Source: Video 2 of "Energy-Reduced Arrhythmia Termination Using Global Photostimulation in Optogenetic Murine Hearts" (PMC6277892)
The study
The authors perfuse isolated hearts of α-MHC-ChR2 mice, whose heart tissue expresses the light-gated channel channelrhodopsin-2, induce ventricular arrhythmia, and test how blue light over the whole heart surface affects it at different intensities and pulse durations.

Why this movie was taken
It is an optical map of the electrical activity of one heart around a single global light pulse from three surrounding blue LEDs (470 nm). Arrhythmia was induced with low potassium, Pinacidil and fast electrical pacing; Blebbistatin reduces motion. Colours show the processed signal of the voltage dye Di-4-ANBDQPQ; no colour scale is given. A blue square in a lower corner marks when the light is on. The paper and its supplement disagree on whether this movie has a 10 ms or a 1 s pulse; the related figures both use 0.25 mW/mm². Single panel; recorded at 1 kHz, 133 µm per camera pixel; printed clock 0 to 998 ms; scale bar 2 mm.

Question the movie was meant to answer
What pattern of electrical activity is on the heart surface before, during and after the light pulse, and does it change?

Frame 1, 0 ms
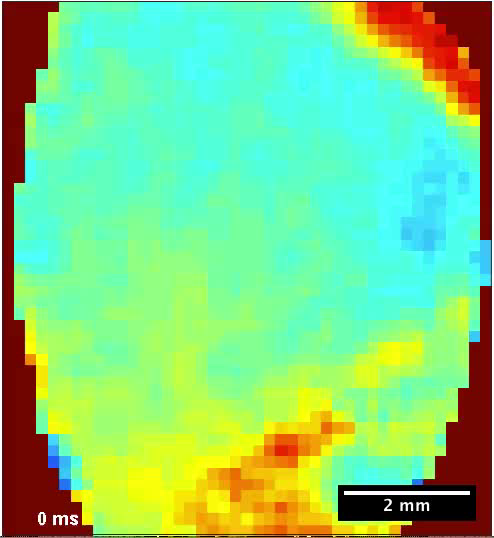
This is the surface of an isolated, perfused mouse ventricle: a sheet of cardiomyocytes coupled by gap junctions. Normally, sodium current depolarises each cell, current spreads to its neighbours, and potassium currents repolarise the tissue, leaving it briefly refractory so that each wave passes once and dies out. Here pinacidil opens ATP-sensitive potassium channels, which is known to shorten the action potential and refractory period. Together with low potassium and fast pacing, this lets waves re-enter recovered muscle. Blebbistatin blocks myosin, uncoupling contraction from the voltage that Di-4-ANBDQPQ reports. The myocytes also carry channelrhodopsin-2, so the blue pulse should open a depolarising cation conductance across the illuminated surface at once, testing whether it disturbs the arrhythmia.

The light is still off, and the ventricle is not electrically uniform. Most of the muscle sits at similar, intermediate signal levels, while two separate regions lie near one extreme: a steep-edged zone at one upper margin and an oblique, patchier band toward the narrower, probably apical, end. These are probably parts of the tissue in a different phase of excitation, as expected during arrhythmia. Without a colour scale I cannot be sure which extreme is depolarised, and one frame cannot show direction or re-entry.

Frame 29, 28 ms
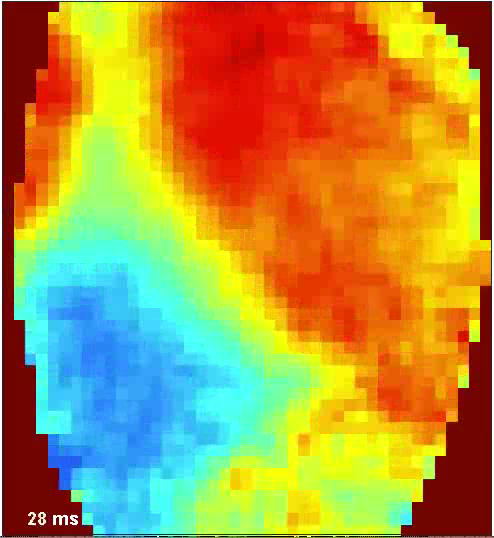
A new excitation wave is crossing ventricular muscle that has just recovered. Over the first 14 ms most of the surface drifts gradually toward one extreme, then tissue along one lateral margin switches to the other within about 6 ms. Slow recovery followed by an abrupt upstroke settles the earlier doubt: the extreme seen in the two zones at 0 ms is depolarised.

The front advances about 1.2–1.5 mm per 4 ms, roughly 0.3–0.4 m/s, as expected for sodium-driven excitation passed through gap junctions. Muscle at the starting margin is already declining by 28 ms, consistent with pinacidil shortening the action potential. The apical region, depolarised earlier, stays intermediate, perhaps still partly refractory.

A second depolarised zone has appeared at the opposite margin, closing on the first front while muscle below both remains repolarised. It may be a wave arriving around the unseen back of the heart, or a separate breakthrough. The light is still off, so this is the arrhythmia's own activity; one passage does not prove re-entry.

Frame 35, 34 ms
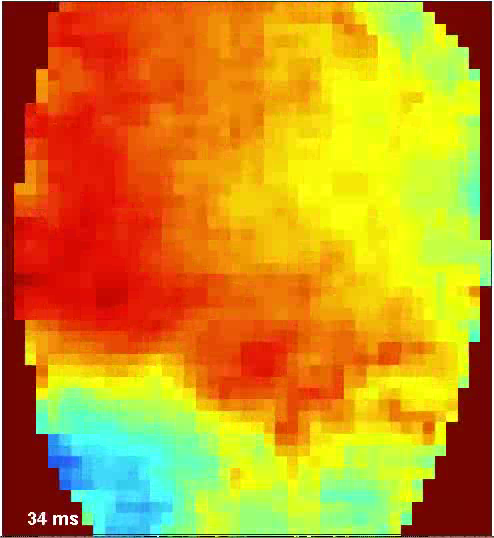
The two excitation waves have met and fused. By 30 ms the strip of recovered muscle between them has depolarised, leaving a single front that sweeps toward the apex into the remaining repolarised muscle. It covers about 0.7–0.8 mm per 2 ms, still roughly 0.3–0.4 m/s. Neither wave appears to pass beyond the other, as expected when each meets muscle the other has just left refractory.

The front does not advance equally everywhere. On the side where the first wave began, it has barely progressed into the apical muscle; its edge turns patchy and fades while the tissue beyond keeps repolarising. That supports the earlier suggestion that this region is still partly refractory, so conduction there is probably slowed or blocked. Meanwhile the first-activated margin repolarises further.

Excitable muscle on one side of the apex and apparent block on the other could let the wave turn and re-enter, but no such turn is visible yet. The light is still off.

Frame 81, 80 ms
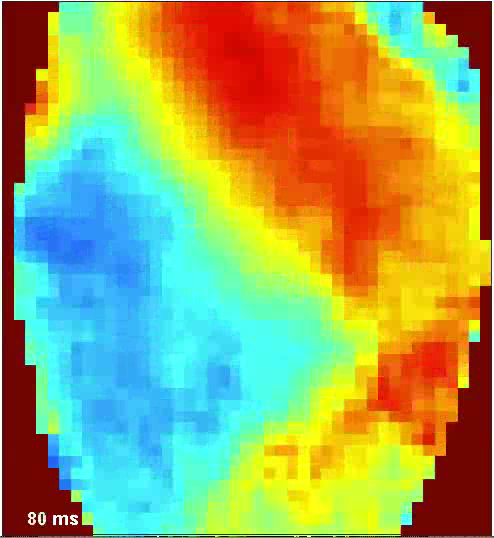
The arrhythmia has started a second cycle, and the pattern now looks like re-entry. By 42 ms the front had filled the recovered apical muscle on the side of the second wave. As that muscle repolarised, depolarisation crossed the apex, reaching the opposite apical margin by 64–72 ms. It moved only about 0.1–0.15 m/s, patchily and at low amplitude, as expected where sodium channels have only partly recovered. This is the turn not yet visible at 34 ms: the muscle where conduction had failed was excited late, from the other side.

Meanwhile the upper ventricle recovered fully. By 72 ms the margin that launched the first wave fired again, and its front now sweeps back across. The opposite margin is depolarising again too, so the sequence repeats after roughly 53–54 ms (about 19 Hz).

The apical wave may feed the new front, but excitation along much of that margin could equally arrive from the unseen back of the heart. The light is still off.

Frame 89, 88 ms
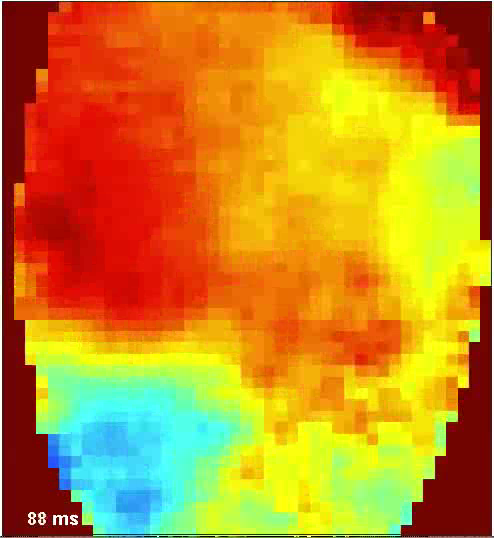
The re-entrant arrhythmia is repeating nearly the same ventricular pattern. By 84 ms the two waves have again fused, closing the gap at the upper lateral margin, and by 88 ms their shared front is heading toward the apex at about 0.3–0.4 m/s. This is the stage seen around 30–34 ms, one cycle of about 54 ms later, so recovery is probably channelling each wave along a similar route. On the side of the first wave, apical muscle that fired late, around 80 ms, is still declining; the front again becomes patchy and weak there, supporting functional refractoriness rather than a random failure. Recovered apical muscle on the other side remains open to excitation.

A small zone at the upper margin stayed repolarised while the wave passed beside it, then depolarised strongly by 88 ms, as its neighbour was recovering. Its sharp boundary suggests weak coupling: perhaps atrial tissue, or basal muscle excited from out of view. The light is still off.

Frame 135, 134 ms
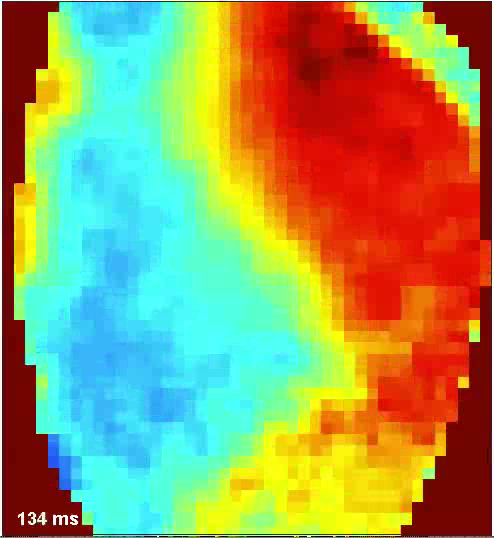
The ventricle has completed another circuit and begun a third similar cycle, which strengthens the case for stable re-entry. By 96 ms the fused front had filled the recovered apical muscle. While the upper ventricle repolarised, depolarisation crossed the apex at about 0.15 m/s and reached the opposite side near 120 ms, the same slow turn as before. The adjoining lateral margin, by then the most fully recovered muscle, began to depolarise by 126 ms, about 59 ms after it last fired; now its strong front sweeps inward as the opposite margin starts to fire, about 54 ms after its own last firing.

The apical wave arrives at the right time to trigger this margin through the patchy, weak depolarisation between them. But a long strip rises almost together, so excitation from the back of the heart remains possible. The sharply bounded upper zone is again out of step, repolarised beside excited muscle, which supports weak coupling. The light is still off.

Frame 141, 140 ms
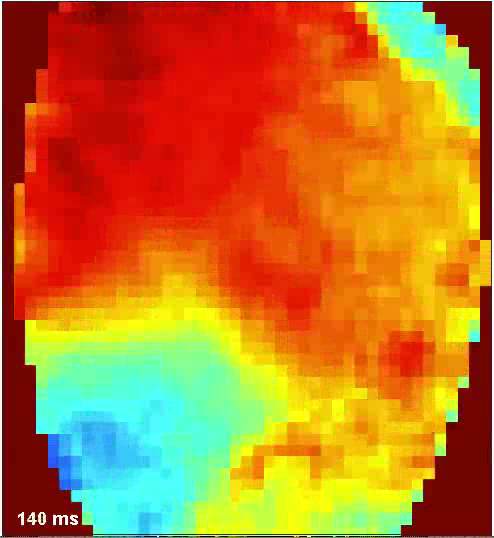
The two excitation waves have collided and fused for the third time, about 54 ms after the last fusion, so the re-entrant rhythm is still stable. The muscle between them closes like a zip from the base: the upper margin joins by 138 ms, and by 140 ms a shared front faces the still-repolarised apical muscle. The junction initially moves at roughly 0.8 m/s, then about 0.4 m/s. The early speed probably reflects the angle between the fronts, helped by both waves feeding current into the narrowing strip, rather than faster cell-to-cell conduction.

The first-activated muscle is already repolarising. Below it, the late-excited apical side again carries only weak, patchy depolarisation, consistent with the same refractory block.

The sharply bounded upper zone remains repolarised although its neighbour is recovering; last cycle it had fired by a similar stage. It is therefore late or skipping a beat, which favours atrial tissue or intermittent conduction over a fixed delay. The light is still off.

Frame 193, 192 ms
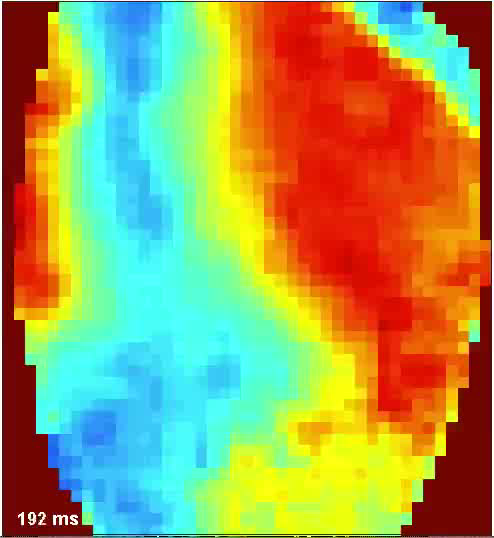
The re-entrant rhythm survives into a fourth similar cycle, about 54–56 ms after the last. The fused front filled the recovered apical muscle by 148 ms, and depolarisation then crossed the apex between 156 and 166 ms at roughly 0.18 m/s. After that it became weak and patchy and advanced more slowly, as expected in partly refractory muscle, while the upper ventricle kept repolarising.

By 184 ms a rounded patch at the first-wave margin had depolarised, strongest at its outer edge and joined to the apical activity only by a weaker strip. That shape keeps open, and perhaps favours, arrival from the unseen back of the heart over direct apical triggering. Its front now approaches the newly firing opposite margin, leaving a narrowing strip of recovered muscle that should soon close.

The sharply bounded upper zone never visibly fired while its neighbour completed a cycle. It is skipping a beat rather than firing late, consistent with intermittent conduction or separate, probably atrial, tissue. The light is still off.

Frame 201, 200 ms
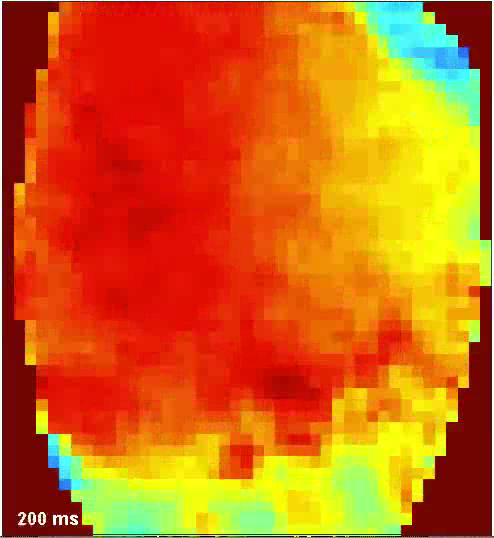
The two excitation waves have met and fused for the fourth time, closing the strip of recovered muscle before 196 ms. At 196 ms a seam along the middle of that former strip is less depolarised than the muscle on either side. It is probably the collision line, where cells fired last and are still completing their upstroke. Fusion comes roughly 54–56 ms after the previous one, so the rhythm still holds.

The shared front then drove into the recovered apical muscle, covering about 0.7–1.3 mm in 4 ms (roughly 0.2–0.3 m/s), while the first-activated side repolarised behind it. By 200 ms the front is ragged where it meets the late-excited side of the apex. Muscle there remains at an intermediate level and partly declines further, again as expected if it is refractory. A small apical edge on the opposite side is still repolarised, so available muscle remains.

The sharply bounded upper zone is still repolarised, although its neighbour has fired and begun recovering. It may be missing a second beat. The light is still off.

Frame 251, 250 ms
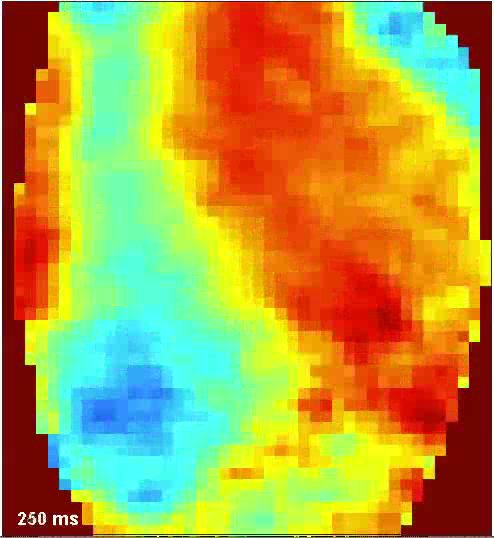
The re-entrant rhythm has turned through the apex again and begun its fifth similar cycle. The first-wave margin fired about 55 ms after its last firing and the opposite margin about 57 ms after. Successive cycles have varied between about 52 and 59 ms with no clear trend, so the circuit is fairly steady.

By 208 ms the fused front had filled the recovered apical muscle. Its strongest depolarisation then hugged the apical rim, at roughly 0.15 m/s, and reached the opposite corner by 232 ms; muscle just inside the rim stayed patchy and intermediate. Probably the wave skirts partly refractory muscle, perhaps passing partly around the unseen tip.

By 242 ms strong depolarisation had climbed that lateral margin almost to a newly fired patch in fully recovered muscle. This continuity weakens the preference I gave at 192 ms for arrival from the back, though the patch's size and intensity still allow it. Its front now nears the newly firing opposite margin.

The sharply bounded upper zone showed no upstroke while its neighbour recovered, confirming a second missed beat. The light is still off.

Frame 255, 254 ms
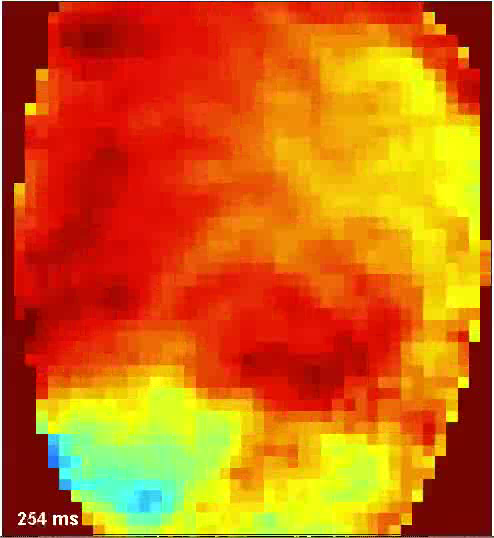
The re-entrant waves have collided and fused for the fifth time, roughly 56–58 ms after the last fusion. The recovered strip closes along most of its length by 252 ms, far too quickly for a zip advancing by conduction alone. The fronts were nearly parallel and only about 1 mm apart in the upper part, so each needed ordinary speed (about 0.25–0.3 m/s) to meet. The less depolarised central seam at 252 ms is fully depolarised by 254 ms, supporting the idea of a collision line completing its upstroke.

The shared front then enters recovered apical muscle, covering about 0.9 mm in 2 ms where the merging waves converge. The late-excited apical side again stays patchy and intermediate.

The sharply bounded upper zone fires after two missed beats, while adjacent muscle recovers. About 166 ms, nearly three ventricular cycles, separates this from its 88 ms firing. That could mean intermittent conduction or a slower, independent atrial rhythm; one interval cannot decide. The light is still off.

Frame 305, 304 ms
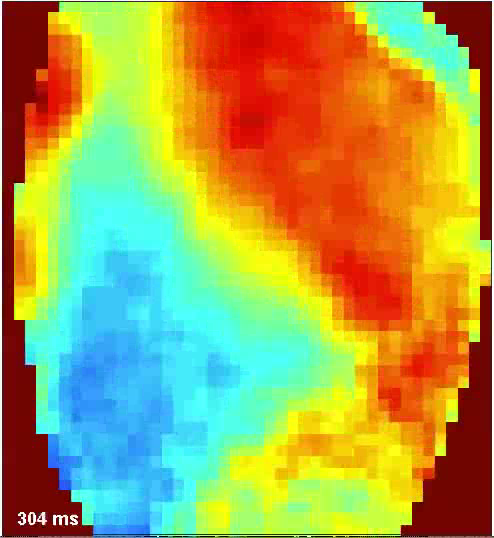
The re-entrant circuit has completed another turn and begun its sixth similar cycle, about 54 ms after the comparable stage at 250 ms. That lies within the range of about 52–59 ms seen so far, so the rhythm remains steady.

By 262 ms the fused front had filled the recovered apical muscle. Depolarisation then crossed the apex at about 0.15 m/s, reaching the far side near 280 ms and turning patchy and weak, while the upper ventricle recovered fully. By 296 ms an oval patch at the first-wave margin had fired strongly, and its front then swept inward at about 0.3 m/s. Some muscle between this patch and the apex reached strong depolarisation only afterward. That order again favours arrival from the unseen back, although weak conduction along the edge could still link them.

The opposite margin is now firing at two sites. The sharply bounded upper zone repolarised later than its neighbour and has not refired. The light is still off.

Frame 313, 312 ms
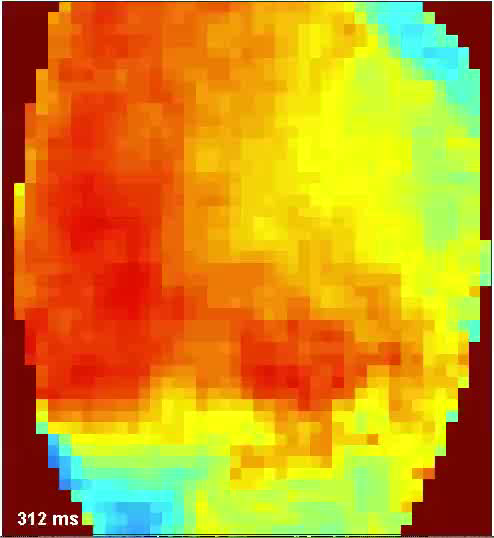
The two excitation waves have collided and fused for the sixth time, about 54 ms after the last fusion, so the re-entrant rhythm still holds. The recovered strip, up to about 2 mm wide, closed within 4 ms, so each wave needed only about 0.25–0.3 m/s. By 308 ms the former strip is the most strongly depolarised muscle in view. Cells at a collision have no resting neighbours left to charge, which is known to boost their action potential and probably contributes here.

That peak fades by 312 ms, and the first-activated side repolarises further, consistent with brief, pinacidil-shortened action potentials. The shared front flattens as it enters the recovered apical muscle at about 0.2 m/s, leaving a small repolarised area at the tip. Toward the late-excited apical side it again breaks into patches.

The sharply bounded upper zone remains repolarised 58 ms after its last firing, so it may be skipping another beat. The light is still off.

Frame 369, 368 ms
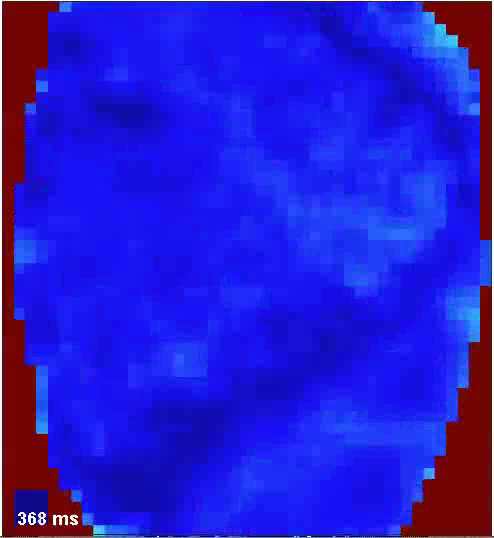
The blue pulse has reached a heart still in re-entry: recovered and excited muscle first converge, then the whole surface signal falls together. Before the light, the seventh cycle ran as usual: depolarisation crossed the apex between 320 and 340 ms, and the first-wave margin fired strongly by 348 ms, about 54 ms after its last firing. When the light marker appeared at 360 ms, that front was still closing on a recovered strip as the opposite margin began to depolarise.

By 362 ms recovered apical muscle that the front had not reached rises within about 4 ms, while excited muscle declines. Channelrhodopsin-2 could do this: its current pulls every cell toward about 0 mV, which would close the gap of excitable muscle the circuit needs. But the rim rises first and strongest, so scattered light may contribute.

By 368 ms almost every region sits below its earlier resting level. Taken literally, that is hyperpolarisation, the opposite of what an inward cation current should do. More likely, the light shifts the optical signal and the processing reads a drop. The faint oblique bands are not safe evidence of a wave, so whether re-entry continues is unknown.

The sharply bounded upper zone showed no firing before the light, supporting another missed beat.

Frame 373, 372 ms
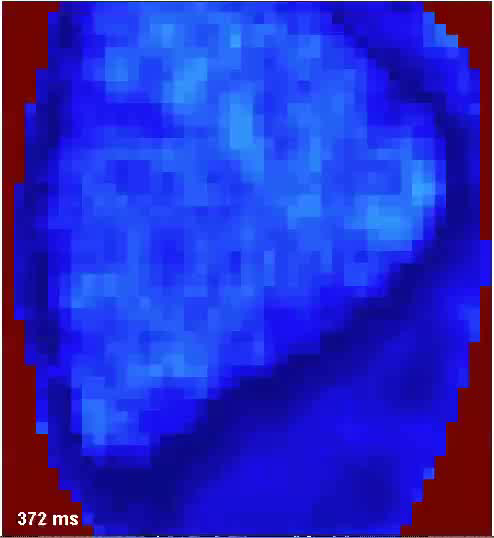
The blue light is already off, so the channelrhodopsin-2 in the myocytes should now be closing, which in other work takes roughly ten milliseconds or more. The light marker is gone by 370 ms, which fits the 10 ms pulse and rules out 1 s.

The ventricle's signal does not rebound evenly. Until 370 ms it stays low, and the oblique apical band and rim even deepen. By 372 ms most of the upper and central ventricle has risen together within about 2 ms, with no visible front, while the apical muscle and rim stay low. Rising at once over several millimetres is too fast for conduction, so it is probably the light artefact lifting, perhaps revealing muscle depolarised by ChR2 or by the wave under way before the pulse. Uneven lighting from three LEDs could explain the low rim.

The sharp apical edge resembles a front facing recovered muscle. But in this study's 1 s recording, of what looks like the same heart, the same apical side also lags when the light goes off over a resting ventricle. The edge is therefore probably optical, and whether re-entry survived remains open.

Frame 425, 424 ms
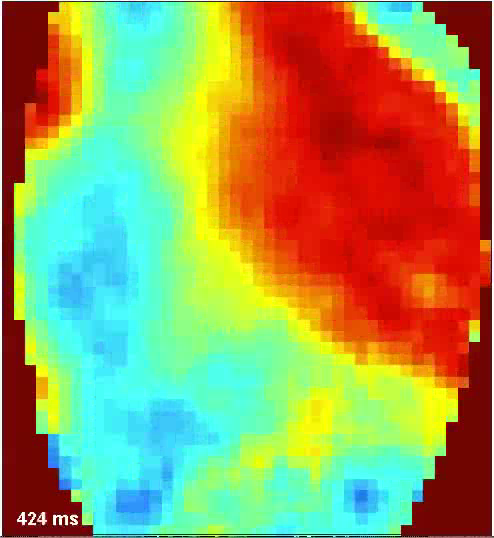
A new wave is crossing the ventricle after a pause in which the whole surface was depolarised together. From 372 to about 382 ms nearly all the muscle rose, without a sweeping front through the upper ventricle, to about 60% of an earlier wave's height, then repolarised together by about 408 ms. In this study's 1 s recording, light-off over a resting ventricle produced a much smaller step, so most of this rise is probably real: muscle held up by ChR2 current, by the wave already under way, or both. The late-excited apical side rose last, by 380 ms. Its edge crept forward at about 0.25 m/s, then the rest flipped in patches; since similar lag follows light-off at rest, it is not safe evidence of a wave.

The first-wave margin fired again at about 418 ms, 72 ms after its last firing, and the opposite margin near 422 ms, 66 ms after. Both exceed the 52–59 ms cycles before light, as expected if the shared depolarisation prolonged refractoriness. The front covers up to about 3 mm by 424 ms (roughly 0.3–0.4 m/s). No strong wave crossed the apex beforehand, so this wave probably came from the unseen back, either as surviving re-entry or as a new beat.

The sharply bounded upper zone fired at about 378–384 ms. That is about 18 ms after light onset and sooner than its previous interval, so the light may have triggered it.

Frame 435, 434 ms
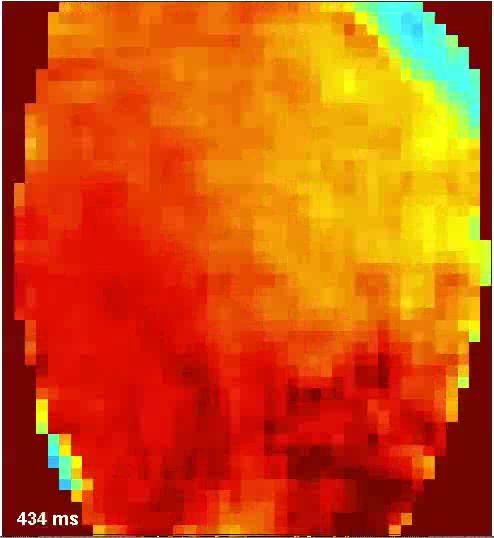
The ventricle has lost the one-sided block that shaped every pre-light cycle with a visible collision. The opposite margin rises along its length by 424–426 ms, strongest at two separate sites, so it is probably fed from the back rather than by one wave running down it. The two sides fuse at about 426–428 ms and close on the apex at roughly 0.3–0.5 m/s. At 428 ms only two islands of recovered apical muscle remain. By 432 ms both have fired strongly, including the late-excited side where conduction used to turn patchy and weak. By 434 ms nearly all visible muscle is depolarised, while the first-wave side is already repolarising.

The longer gap after the light probably let this muscle recover fully, perhaps because the shared depolarisation evened out refractoriness, though a spontaneous change is possible. With no apical muscle left to excite late, the slow turn has no visible path. This may therefore be the arrhythmia's last wave, unless the unseen back sustains it.

The sharply bounded upper zone stays repolarised, again out of step.

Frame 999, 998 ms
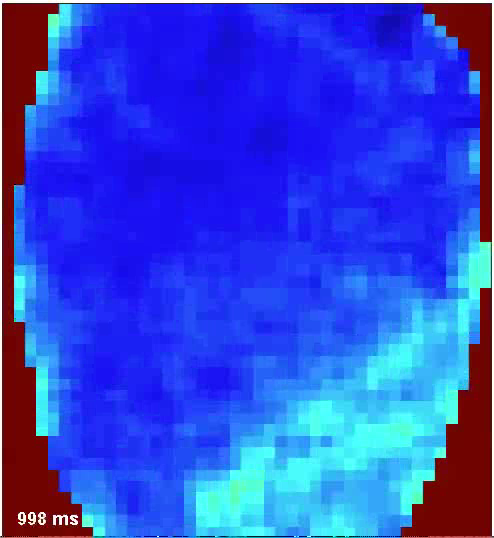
The re-entry has ended: the ventricle rested for more than 400 ms, fired one isolated beat, and is now finishing its repolarisation. After the 434 ms wave no front followed. The muscle repolarised together, reached a steady low level by about 510 ms and stayed there until about 930 ms, long enough for seven or eight arrhythmic cycles. This supports the 434 ms suggestion of a last wave. ChR2 depolarisation probably contributed by prolonging refractoriness, although spontaneous termination cannot be excluded.

At 932 ms depolarisation appeared on the side opposite the first-wave margin, and by 938 ms it covered nearly all visible muscle, including the apical side that used to block. That is much faster than surface conduction at 0.3–0.4 m/s, so excitation probably broke through from inside the wall, as conduction-system beats do.

The sharply bounded upper zone fired alone at about 580, 670 and 836 ms while the ventricle rested. It therefore has its own rhythm and is probably atrium. The ventricular beat came about 97 ms after its last firing, so it may be a slowly conducted beat after two blocked ones, or an escape beat. In this study's 1 s recording, slow ventricular beats followed the same zone by about 55–95 ms, which favours conduction.

The oblique apical band stayed above its surroundings throughout the rest, so its height now is mainly a lasting baseline offset.

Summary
Cardiomyocytes pass excitation to their neighbours through gap junctions, then become briefly refractory. Pinacidil, low potassium and fast pacing let waves re-enter recovered muscle. Before the light, this ventricle repeated nearly the same cycle every 52–59 ms. That is close to the roughly 17 Hz of single large re-entrant circuits mapped in other ChR2 mouse hearts (PMC5066272). Waves from opposite margins fused (about 30, 84, 140, 196, 252 and 308 ms) and ran toward the apex at roughly 0.2–0.4 m/s, but broke up in poorly excitable muscle on one side. Depolarisation then crossed the apex slowly (0.1–0.18 m/s) before that margin fired again. The circuit may also have used the unseen back of the heart.

The light marker was on from 360 ms and gone by 370 ms. Recovered and excited muscle converged by 362 ms; the signal drop that followed is probably optical. By about 382 ms nearly the whole surface was depolarised together, and it repolarised together by 408 ms. One more wave crossed from 416 ms, and by 432–434 ms both sides of the apex had fired. The ventricle then rested from about 510 to 930 ms, fired one rapid beat at 932–938 ms, and was repolarising at 998 ms.

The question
The movie answers it: the pattern changed. Before light, activity was fast, repeating and consistent with re-entry (28–34, 80–88 and 250–254 ms). During light, only the convergence at 362 ms is suggestive; the drop by 368 ms cannot be read as voltage. Afterward the next wave was late (66–72 ms after the previous one), apical block disappeared (428–434 ms), and no ventricular wave followed for about 500 ms. The later beat was a single, near-simultaneous activation, unlike the earlier waves. The marker's timing supports a 10 ms pulse. A brief global pulse that fills the excitable gap is a proposed way to stop re-entry (PMC6563676), and the shared depolarisation near 382 ms fits it, but one further wave came first. There is no unlit control here, so one heart could have stopped spontaneously.

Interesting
1. Conduction failed repeatedly on the same apical side during the arrhythmia, yet that muscle fired fully at 430–432 ms and again at 936–938 ms, after longer rests. That favours longer refractoriness over scar; I am fairly sure the block was functional, but not why it sat there. Its raised baseline during the quiet period may be optical. Slow pacing with refractory-period mapping, then histology of fibres and connexin-43, would test this.

2. The sharply bounded upper zone fired out of step (about 82, 252, 378, 580, 670 and 836 ms), three times while the ventricle was silent. It is probably atrium. The ventricular beat at 932 ms followed its last firing by about 97 ms, which could be slow atrioventricular conduction after blocked beats, or coincidence with an escape beat. An atrial electrogram and anatomical imaging would decide.

3. Between arrhythmic waves, muscle stayed about a fifth of a wave's height above the level it held from 510 to 930 ms. Cells may never have fully repolarised during arrhythmia, leaving sodium channels partly inactivated and conduction slow. It also means the 368 ms signal, below the levels between waves, was not below true rest in most muscle. Confidence is moderate, since dye baseline or processing could shift. Microelectrode recordings, plus identical pulses in hearts lacking channelrhodopsin-2, would separate voltage from artefact.

